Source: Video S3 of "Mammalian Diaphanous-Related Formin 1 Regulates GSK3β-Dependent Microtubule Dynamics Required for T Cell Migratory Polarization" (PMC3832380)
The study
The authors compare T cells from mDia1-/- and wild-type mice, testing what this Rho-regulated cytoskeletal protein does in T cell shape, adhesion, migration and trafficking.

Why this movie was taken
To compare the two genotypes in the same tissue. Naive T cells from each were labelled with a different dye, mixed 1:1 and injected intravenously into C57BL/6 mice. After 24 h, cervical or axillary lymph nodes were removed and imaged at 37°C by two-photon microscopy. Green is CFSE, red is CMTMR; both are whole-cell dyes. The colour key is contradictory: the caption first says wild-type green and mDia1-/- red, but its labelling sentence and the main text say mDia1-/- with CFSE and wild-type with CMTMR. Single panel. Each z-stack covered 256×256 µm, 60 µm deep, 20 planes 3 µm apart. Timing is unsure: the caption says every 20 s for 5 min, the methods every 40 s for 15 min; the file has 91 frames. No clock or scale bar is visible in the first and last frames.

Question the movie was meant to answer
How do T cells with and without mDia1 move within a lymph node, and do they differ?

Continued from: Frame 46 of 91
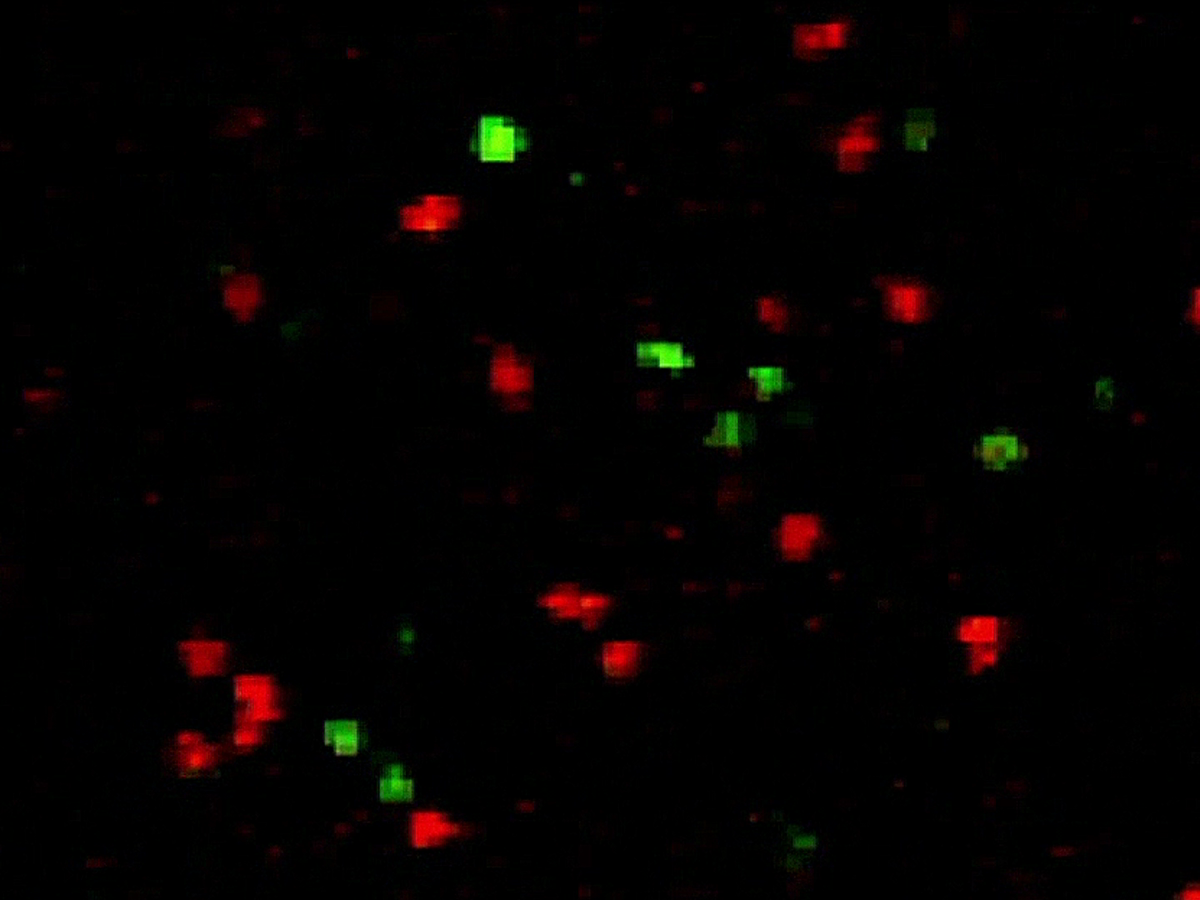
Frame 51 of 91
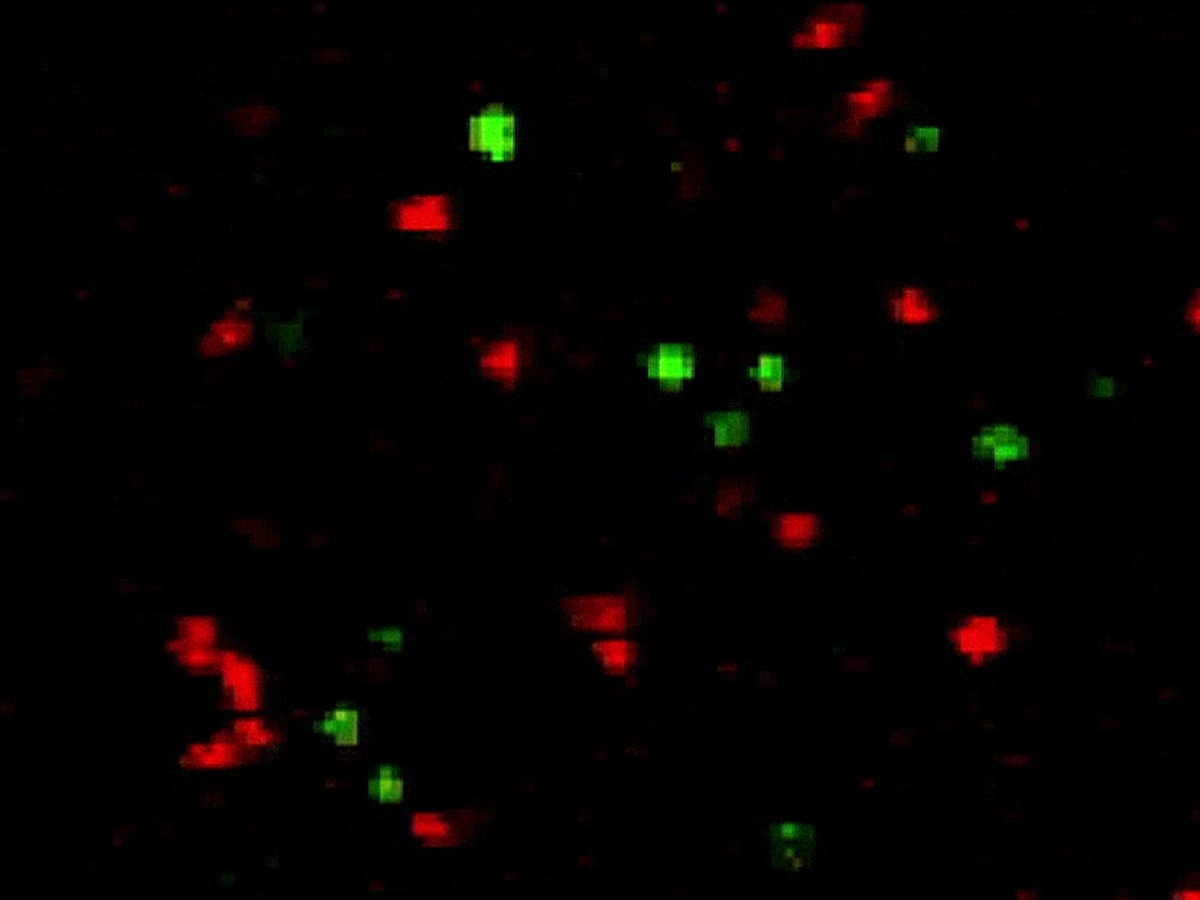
Several CMTMR cells enter a travelling phase together. At upper right and on the left, one cell each stretches along its path, then gathers toward its leading end after nearly a cell length of travel. Below centre, the cell that had led with a thin process keeps its direction for another half to two-thirds of a length; its body broadens in front while the tapered rear shortens, probably by myosin contraction.

CFSE cells mostly remain within a quarter length. The one that had stretched sideways near the centre rounds up, so that stretch did not lead to travel; a faint lower-left cell shifts slightly under half a length. This strengthens the gap between dyes, though many CMTMR cells also stay put and the conflicting key leaves the genotype open.

At lower left, the middle CMTMR cell moves against the uppermost one, while the small body detaches from it and joins the outer cell. My reassignment at frame 46 therefore looks doubtful; the body may be the outer cell's process or a separate cell.

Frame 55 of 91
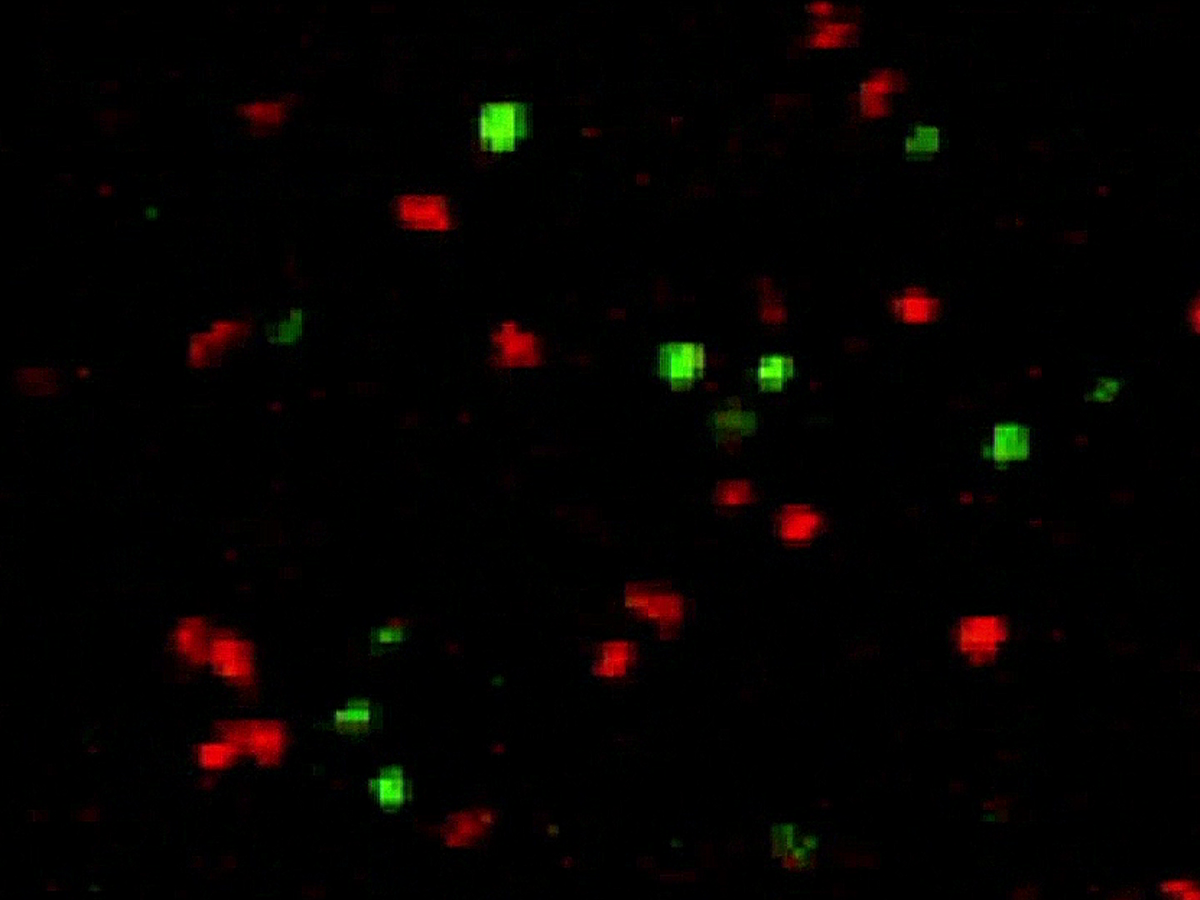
The CMTMR cell below centre, the one that had led with a thin process, makes a quick run of about a cell length away from its neighbour, which stays in place, so the tissue is not drifting fast and each cell sets its own pace. Its old position fades as the new one brightens, which is blending between two recorded time points. I should therefore treat the stretch-then-gather sequences I described at frame 51 more cautiously as evidence for rear retraction. The lowest CMTMR cell also advances by about two-thirds of a length.

At lower left, most of the outer cell's signal shifts into the small body, leaving a smaller tail. This favours one cell pushing out a process and moving its contents into it, probably by actin protrusion followed by myosin contraction, although two touching cells remain possible. The middle cell shortens and draws away.

Most CFSE cells move a third of a length or less; the right-hand one loses its lobes and rounds up, and the original central one fades and spreads. The longest steps are again in CMTMR cells, yet several of those stay still.

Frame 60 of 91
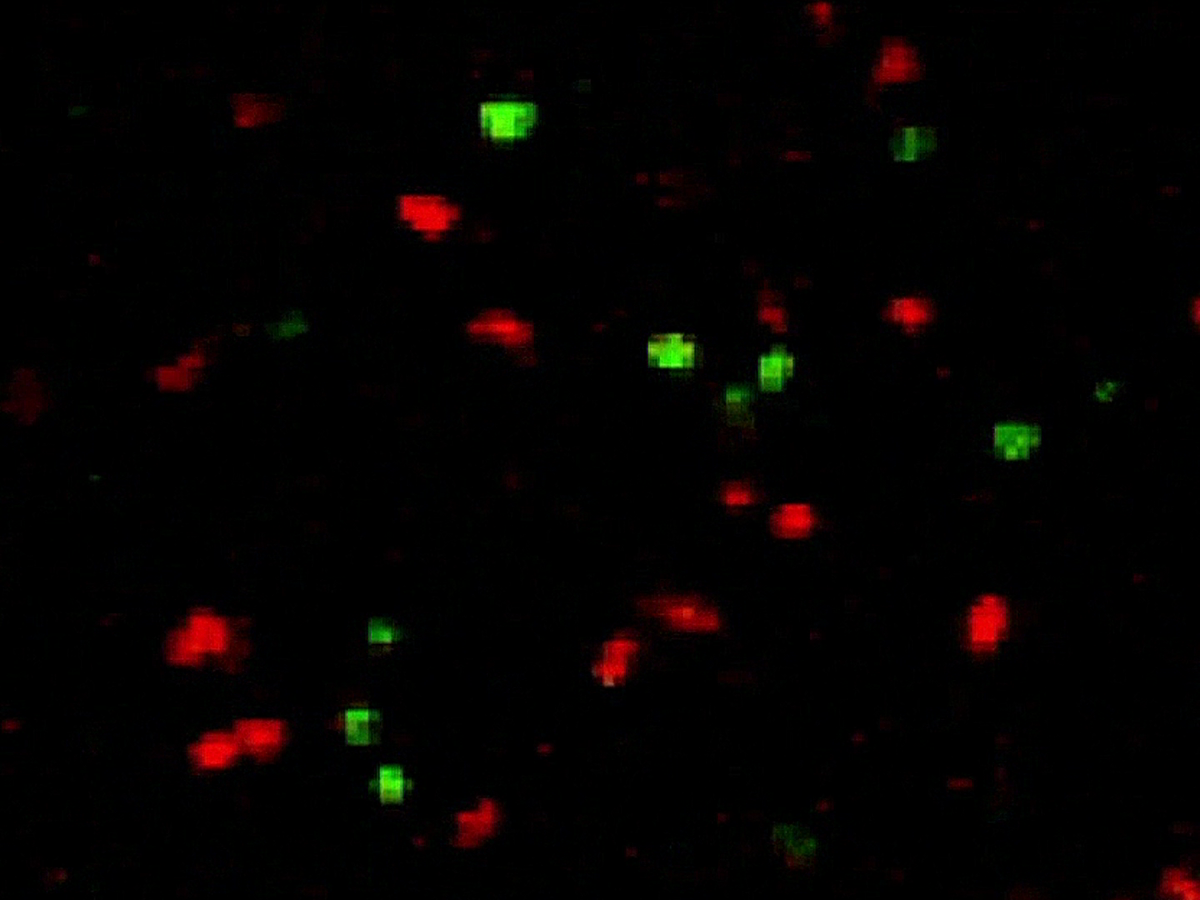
Several CMTMR cells keep crawling, and one CFSE cell now shows that its population can do the same. On the left, a CMTMR cell moves a little over a cell length away from its faint CFSE neighbour, roughly continuing the direction of its earlier run. This persistence suggests that it has kept one stable front. Its intermediate strand again shows old and new positions blended, so it says little about rear retraction. At upper right, another CMTMR cell advances about two-thirds of a length.

Below centre, the CMTMR cell that had just run elongates and shifts more than half a length, while its neighbour stretches without leaving. The original central CFSE cell, which had dimmed, gathers and brightens about half a cell length nearer a small CFSE neighbour. The CFSE cell that had stretched sideways earlier flattens and shifts by about a third of its length, and most other CFSE cells move less, so they can deform without much travel.

At lower left, signal grows again in the outer part until two similar bodies meet at a narrow waist. This undercuts my frame 55 reading of one cell moving its contents forward; two touching cells now seem likelier.

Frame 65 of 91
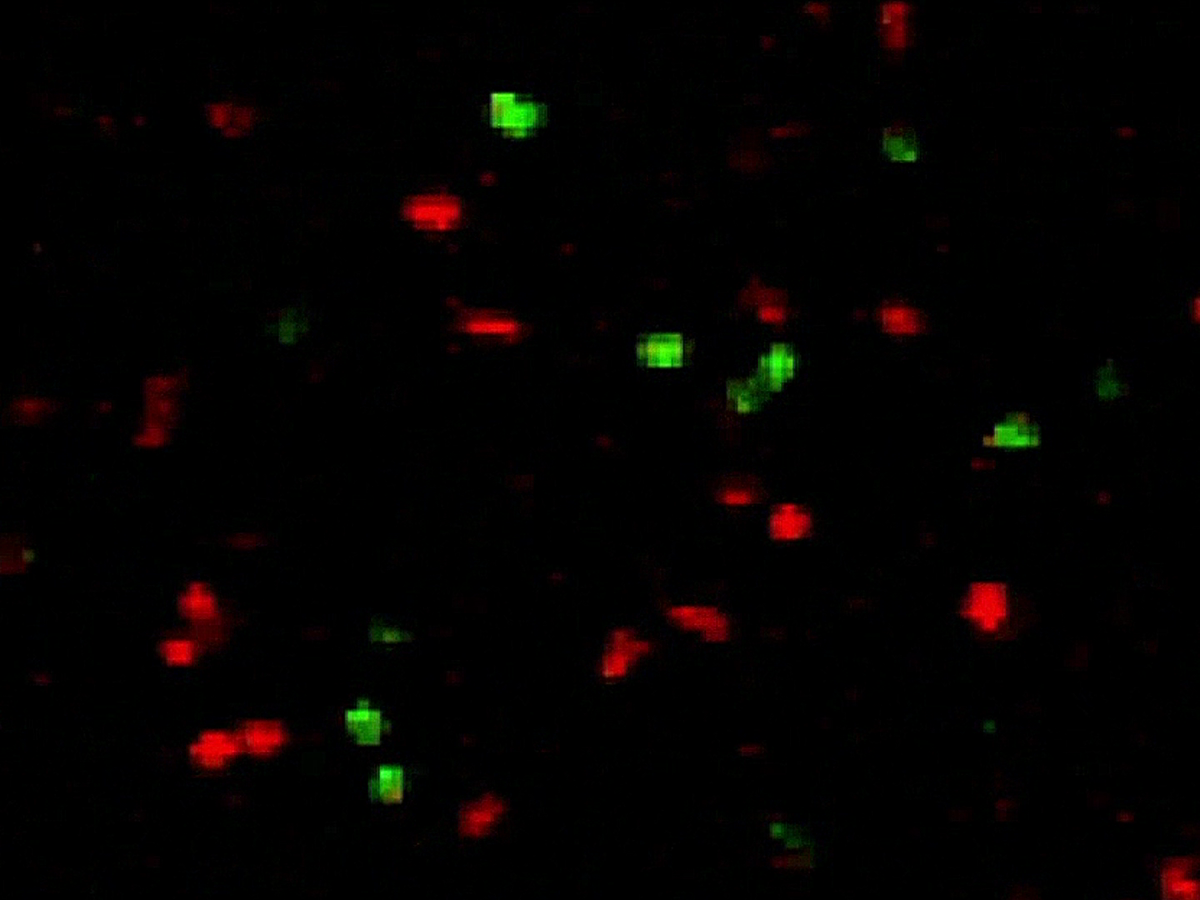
Contact between CMTMR cells proves brief in one place and lasting in another. In the upper lower-left group, the merged body resolves into two bright ends, one advancing about half a cell length away from the other, with dim signal beside them. These are probably the two cells that met around frame 51 now parting, as expected for naive T cells without antigen-driven adhesion, though one stretched cell is possible. The pair below keeps its narrow waist and hardly moves, still favouring two touching cells.

Two CMTMR cells run farther. The left one dims and elongates while its centre moves more than a cell length on a steeper course, so it probably turned; blending may exaggerate its stretch. The upper-right one moves about a cell length and reaches the edge of the field, after keeping roughly one course since frame 46.

CFSE cells again mostly reshape: the right-hand one flattens into a wedge, and two near the centre come into apparent contact. The fainter of these is the cell that was central at the start; it had shifted about three-quarters of a length toward the other since frame 51, so the contact reflects crawling and extension toward the neighbour, with depth change at most a helper. The gap in travel persists, but many CMTMR cells also barely move.

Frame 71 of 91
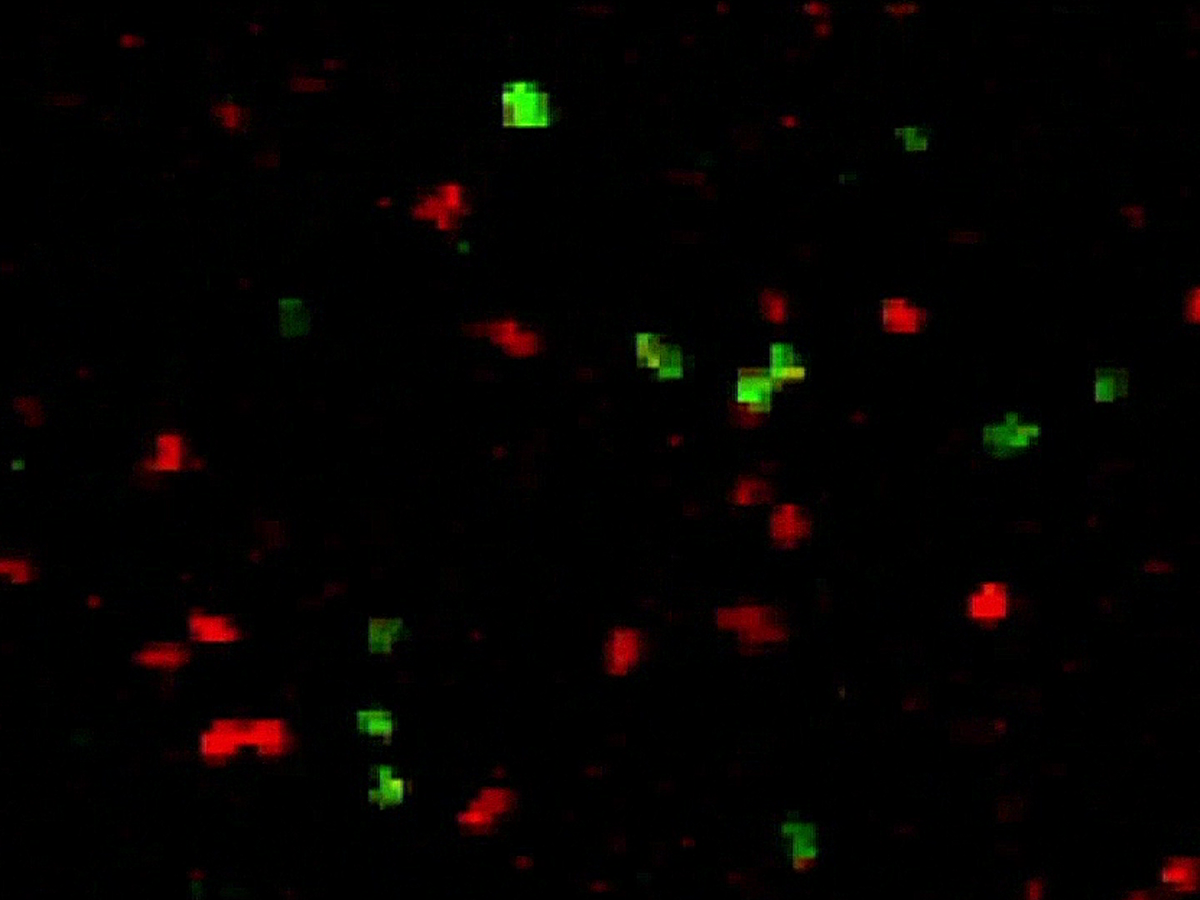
Two CMTMR cells continue their runs while the CFSE population still mostly reshapes in place. On the left, the CMTMR runner advances by about two-thirds of a cell length and becomes compact, bending slightly back toward the middle but still moving along the steeper course, so the turn seen earlier became a new direction of travel. Below centre, the earlier runner again moves about a cell length away from its neighbour, which stays put and rounds up; this suggests a lasting front-rear polarity. At upper right, the third runner crosses the edge and leaves the field. The intermediate strands are largely blended positions, so they do not show rear retraction.

In the upper lower-left group, a dark gap now separates two bodies, supporting two cells. However, the upper one moves back by about half a length, so this is not simple parting. The pair below broadens its link into an arch, leaving two touching cells or one bent cell possible.

CFSE cells shift about a third of a length or less. The one left of the touching pair becomes lobed, and the pair remains in narrow contact, its lower member brightening strongly. Their shape changes without travel would fit intact protrusion but poor commitment to one front, though the key still leaves their genotype open.

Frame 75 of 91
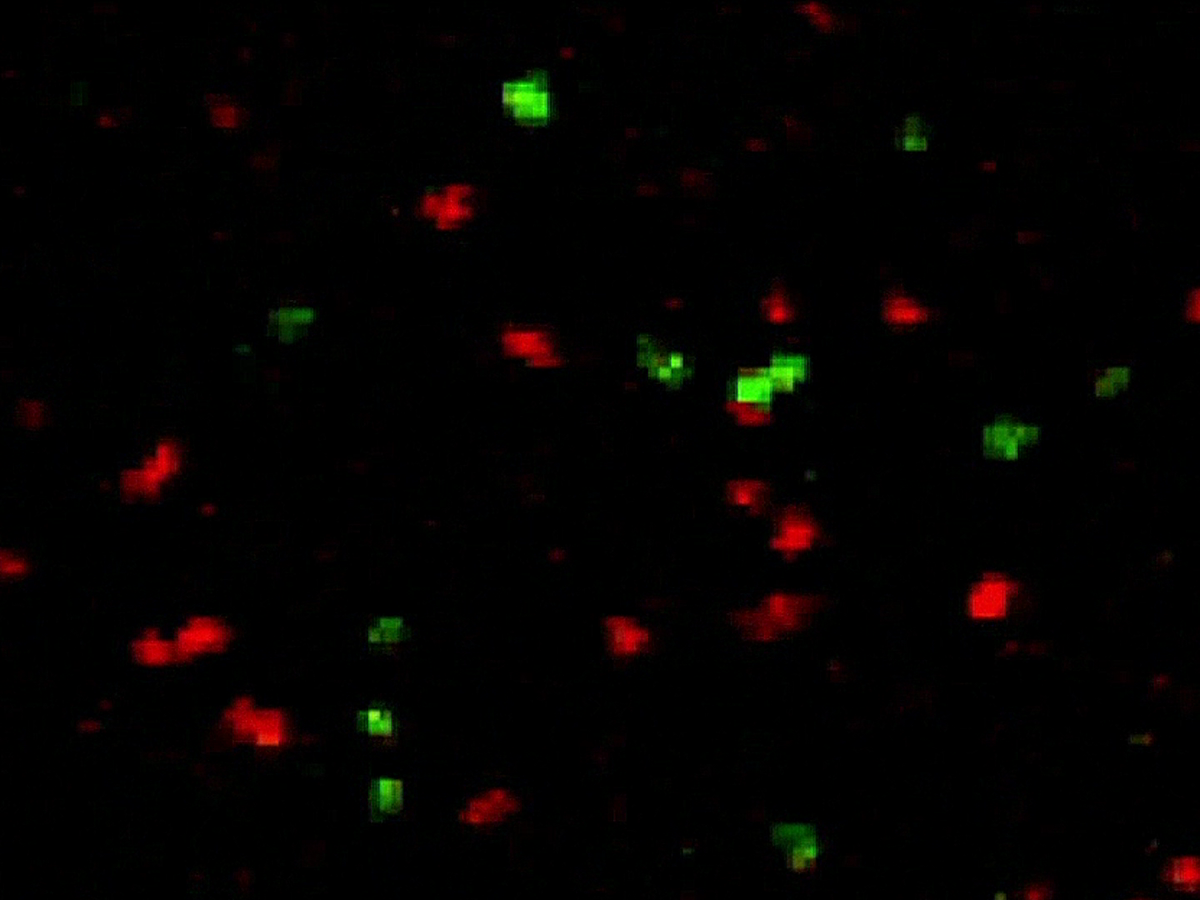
Two CMTMR runners keep their fronts while the CFSE cells stay nearly in place. On the left, the runner draws out from a compact body into an oblique shape, with new signal growing ahead along its existing course while the older end stays. Below centre, the other runner shifts about half a cell length further from its neighbour. Actin assembly probably sustains both fronts, though blended time points may exaggerate the stretching. Left of centre, a CMTMR cell loses its thin tail as its body advances by about a third of a length, as expected if myosin contraction pulls in the rear.

At lower left, the arched pair gathers into one lobed body as its outer arm fades. This revives the single bent cell reading, with one arm retracted, although one of two cells may have moved over the other or out of depth. The two bodies above touch again, so their separation was brief.

CFSE cells move a quarter length or less; the touching pair near the centre broadens its contact, so the gap in travel persists.

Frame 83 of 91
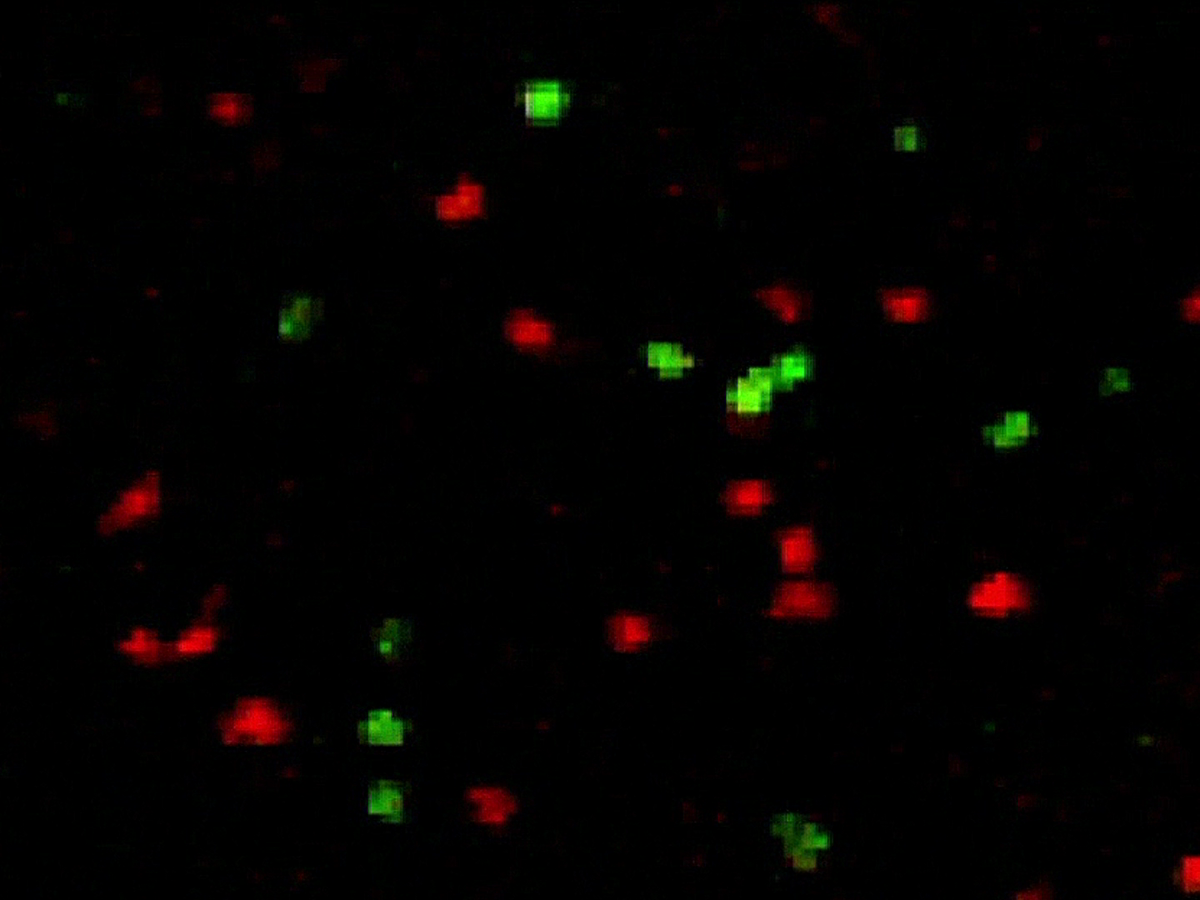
The two CMTMR runners keep advancing, so their front-rear polarity outlasts single steps. On the left, the runner shifts about half a cell length along its existing course; its old rear end disappears while a narrow tip leads, as expected if actin extends the front and myosin contraction draws in the rear. Below centre, the other runner gathers from a stretched shape into a compact body about half a length on, and comes into apparent contact with a CMTMR cell that has lengthened toward it.

In the upper lower-left group, the two bodies stay linked by dim signal while a thin process grows from the inner one, probably a probe. The lobed body below rounds up without splitting, which favours one cell, though overlap in depth remains possible.

CFSE cells again shift a third of a length or less. The left one turns its long axis and the right-hand one narrows, so they reshape without much travel, and the central pair stays in contact. Many CMTMR cells also barely move.

